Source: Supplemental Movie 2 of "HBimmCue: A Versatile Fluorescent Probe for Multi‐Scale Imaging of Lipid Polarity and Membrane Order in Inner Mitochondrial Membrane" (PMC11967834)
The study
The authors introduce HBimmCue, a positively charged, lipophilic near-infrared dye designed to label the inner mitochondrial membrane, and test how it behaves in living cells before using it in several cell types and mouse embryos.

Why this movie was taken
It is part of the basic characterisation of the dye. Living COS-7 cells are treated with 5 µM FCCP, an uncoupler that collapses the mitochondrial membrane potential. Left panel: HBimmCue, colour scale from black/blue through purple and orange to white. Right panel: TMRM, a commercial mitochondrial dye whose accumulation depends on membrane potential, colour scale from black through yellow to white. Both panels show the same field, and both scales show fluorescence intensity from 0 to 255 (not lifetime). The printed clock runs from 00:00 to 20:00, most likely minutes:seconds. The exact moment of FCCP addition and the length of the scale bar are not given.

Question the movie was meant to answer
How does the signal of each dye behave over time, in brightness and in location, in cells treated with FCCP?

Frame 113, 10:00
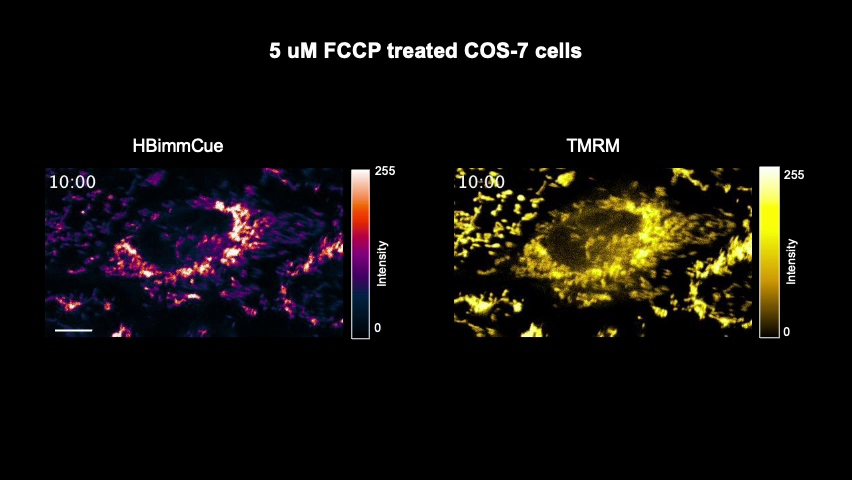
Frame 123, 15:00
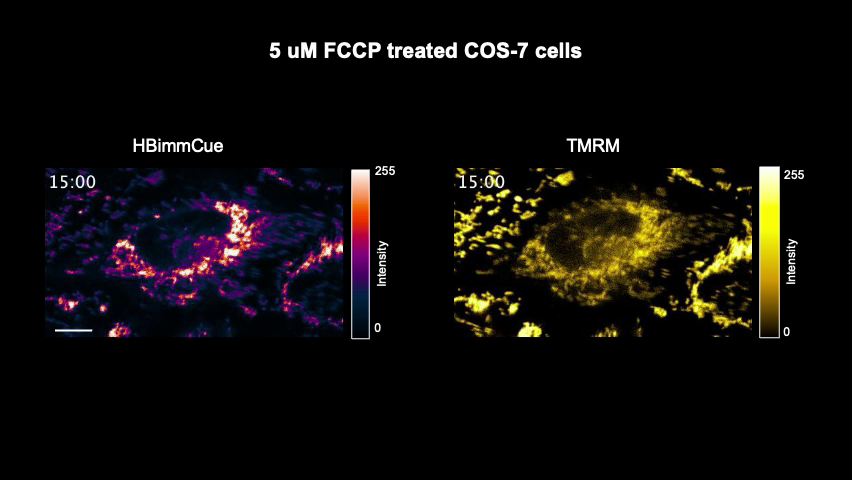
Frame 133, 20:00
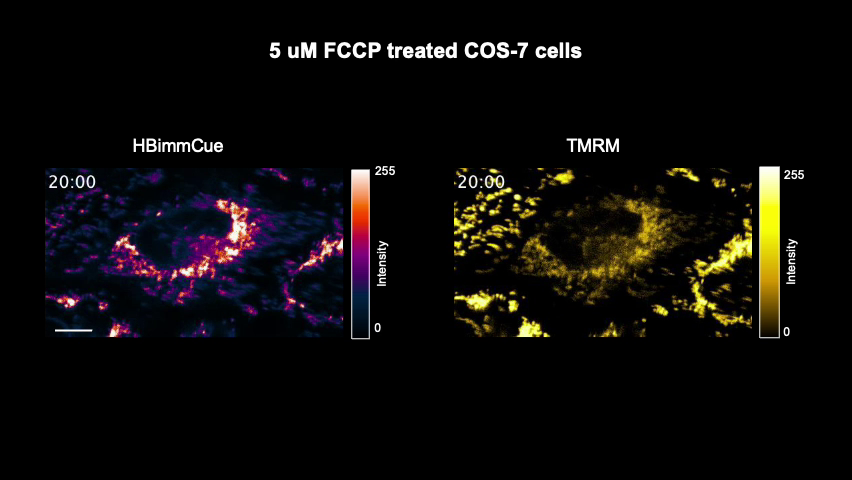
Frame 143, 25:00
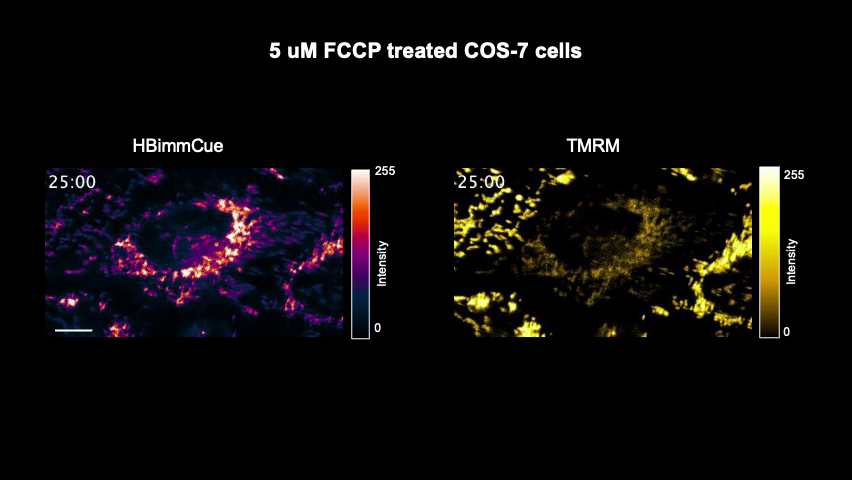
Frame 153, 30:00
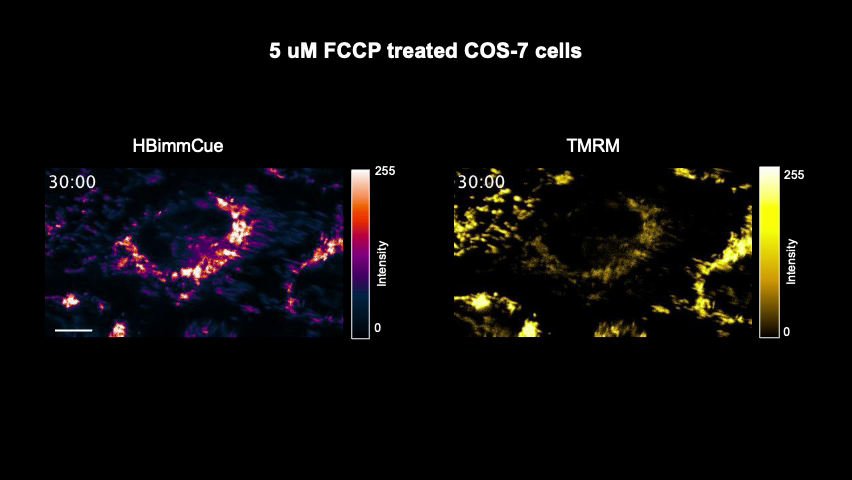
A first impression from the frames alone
A bounded perinuclear compartment gains diffuse HBimmCue and keeps it after TMRM has left. Seen: the patch grows from about 10:00, reaches more than twice its 00:00 HBimmCue level, and persists to 45:00. TMRM also fills it more than the probable nucleus at 10:00 to 20:00, clears there later than over the nucleus, and is nearly absent by 40:00. The patch has a fairly abrupt edge toward the nucleus, unlike a soft out-of-focus blur. Inference: it could be a membrane-rich juxtanuclear region (Golgi, ER, recycling endosomes, lysosomes) receiving a released HBimmCue fraction, or a mitochondrial layer just above or below the focal plane. If redistribution is real, retention of the probe is partly voltage-dependent.

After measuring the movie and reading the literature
Mitochondrial dye brightens beside one depolarised nucleus
In one cell that lost its mitochondrial voltage, a dye said to stay in mitochondria more than doubled in a patch beside the nucleus and remained there after a voltage-dependent dye had gone, but the movie cannot tell whether the dye moved to other membranes or blurred mitochondria came into view.

What cannot be settled comes first. There is one depolarised cell, no z-stack, no organelle marker and no vehicle control, and Figure S5 could not be opened. The test that should separate dye transfer from blurred mitochondria gave a mixed answer.

What is seen is solid. The central COS-7 cell has two dark nuclear lobes with a wedge of cytoplasm between them. At 00:00 the wedge holds some mitochondria and a faint haze. HBimmCue there rises from 46 to 109 by 20 min and is 89 at 45 min, while TMRM rises from 32 to 61 at 10 min and then disappears. The file has ten distinct images. The diffuse floor gains more here than anywhere else in the frame, and its rise is complete when the cell's TMRM has fallen to about half.

Two readings remain almost level. Either voltage loss frees part of the HBimmCue and nearby membranes catch it, or mitochondria above or below the plane move, swell or cluster into the section. I compared TMRM at equal HBimmCue. At 25 min the patch is TMRM-poorer than 107 of 117 windows of the same cell, and at 35 min than 90 of 94. But at 20 min it is ordinary (29 of 107 windows as low or lower), at 0 min it was already TMRM-poor (observed/predicted 0.70), and the strongest deficits fall where TMRM is clipped to zero (49% of matched patch pixels at 30 min, 78% at 35).

Other results also speak for mitochondria: texture shared with TMRM, an edge softer than that of the crescent, and two bottom-edge regions that rise in both dyes, with floor increases although TMRM is kept there. Three other neighbouring regions show no lasting HBimmCue increase, which limits a field-wide focus change. I give transfer about 43% and mitochondria about 42%. Golgi, ER and lysosome are guesses, and FCCP as the cause is untested, since neighbours in the same medium kept much of their TMRM.

HBimmCue without FCCP (Movie S1) forms no such patch, though its clipped background makes this weak.

The paper states nearly unchanged HBimmCue brightness after FCCP and mentions redistribution only after fixation. The cell's mean HBimmCue, 59 at start and 62 at end, fits the brightness statement while its distribution shifts inward. PK Mito Orange is already known to be partly released by FCCP. What would be new is only a destination for HBimmCue, and one cell does not establish it.

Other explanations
Mitochondria moving into the optical section, or swelling, fragmenting or clustering there: about 42%, nearly equal. For: mitochondria in the cleft at 0 min; persistent HBimmCue/TMRM texture match; soft edge; two bottom-edge regions, TMRM-positive, rise in both dyes (HBimmCue 33 to 80 and 14 to 56; TMRM 35 to 93 and 4 to 38), the first at the time of the patch rise; ordinary TMRM/HBimmCue ratio at 20 min. Against: three other neighbouring regions show no lasting mean HBimmCue increase and small floor changes; patch TMRM at matched HBimmCue low at 25-40 min.
HBimmCue brightening in place (unquenching, polarity), about 9%. For: cell mean HBimmCue rises from 59 to 74, then 62, more than conserved dye would give. Against: cleft gains while periphery falls.
Photodamage as the trigger instead of FCCP, about 4%: for, neighbours in the same medium keep much of their TMRM; against, they receive the same scan.
Display or compression artefact, about 2%.

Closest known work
Nearest: PMC9907107 (opened), PK Mito Orange. 10 µM FCCP partially releases this inner-membrane dye, more slowly and less than TMRE. Same: cationic inner-membrane stain, uncoupler, partial voltage dependence. Left as new: only a possible juxtanuclear destination, for HBimmCue, in one cell.
PMC11087744 (opened): PKMO diffuses to ER and other membranes after aldehyde fixation; trigger differs.
PMC11967834 (source): same for HBimmCue after PFA.
PMC10627182 (opened): MitoView 633 follows TMRM on FCCP.
PMC4303146 (opened): cyanine uptake falls when CCCP is given before dye.
PMC11116397 (opened): HBmito Crimson; no FCCP match.
PMC7382495 (opened): no match for FCCP, CCCP or membrane potential.

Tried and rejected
Lateral drift: mostly under 1 px per step against a 27 x 20 px patch. HBimmCue saturation: at most 1% of pixels. TMRM bleed-through as late source: opposite trends. Lateral glare from the crescent: nuclear lobes stay at about 5-22. Smoothing bias in the first matched-brightness test: repeated on unsmoothed pixels and with a left-out prediction; the late deficit stayed but the 20 min result was ordinary and the 0 min baseline already low. Gain versus starting mitochondria: correlation -0.1 (TMRM) and -0.02 (HBimmCue), 0.26 with TMRM at 10 min, not decisive. My earlier statement that neighbours gain almost no floor was too wide: the bottom edge does. Not achieved: Figure S5/S6 images; a defocus model, because TMRM is clipped.

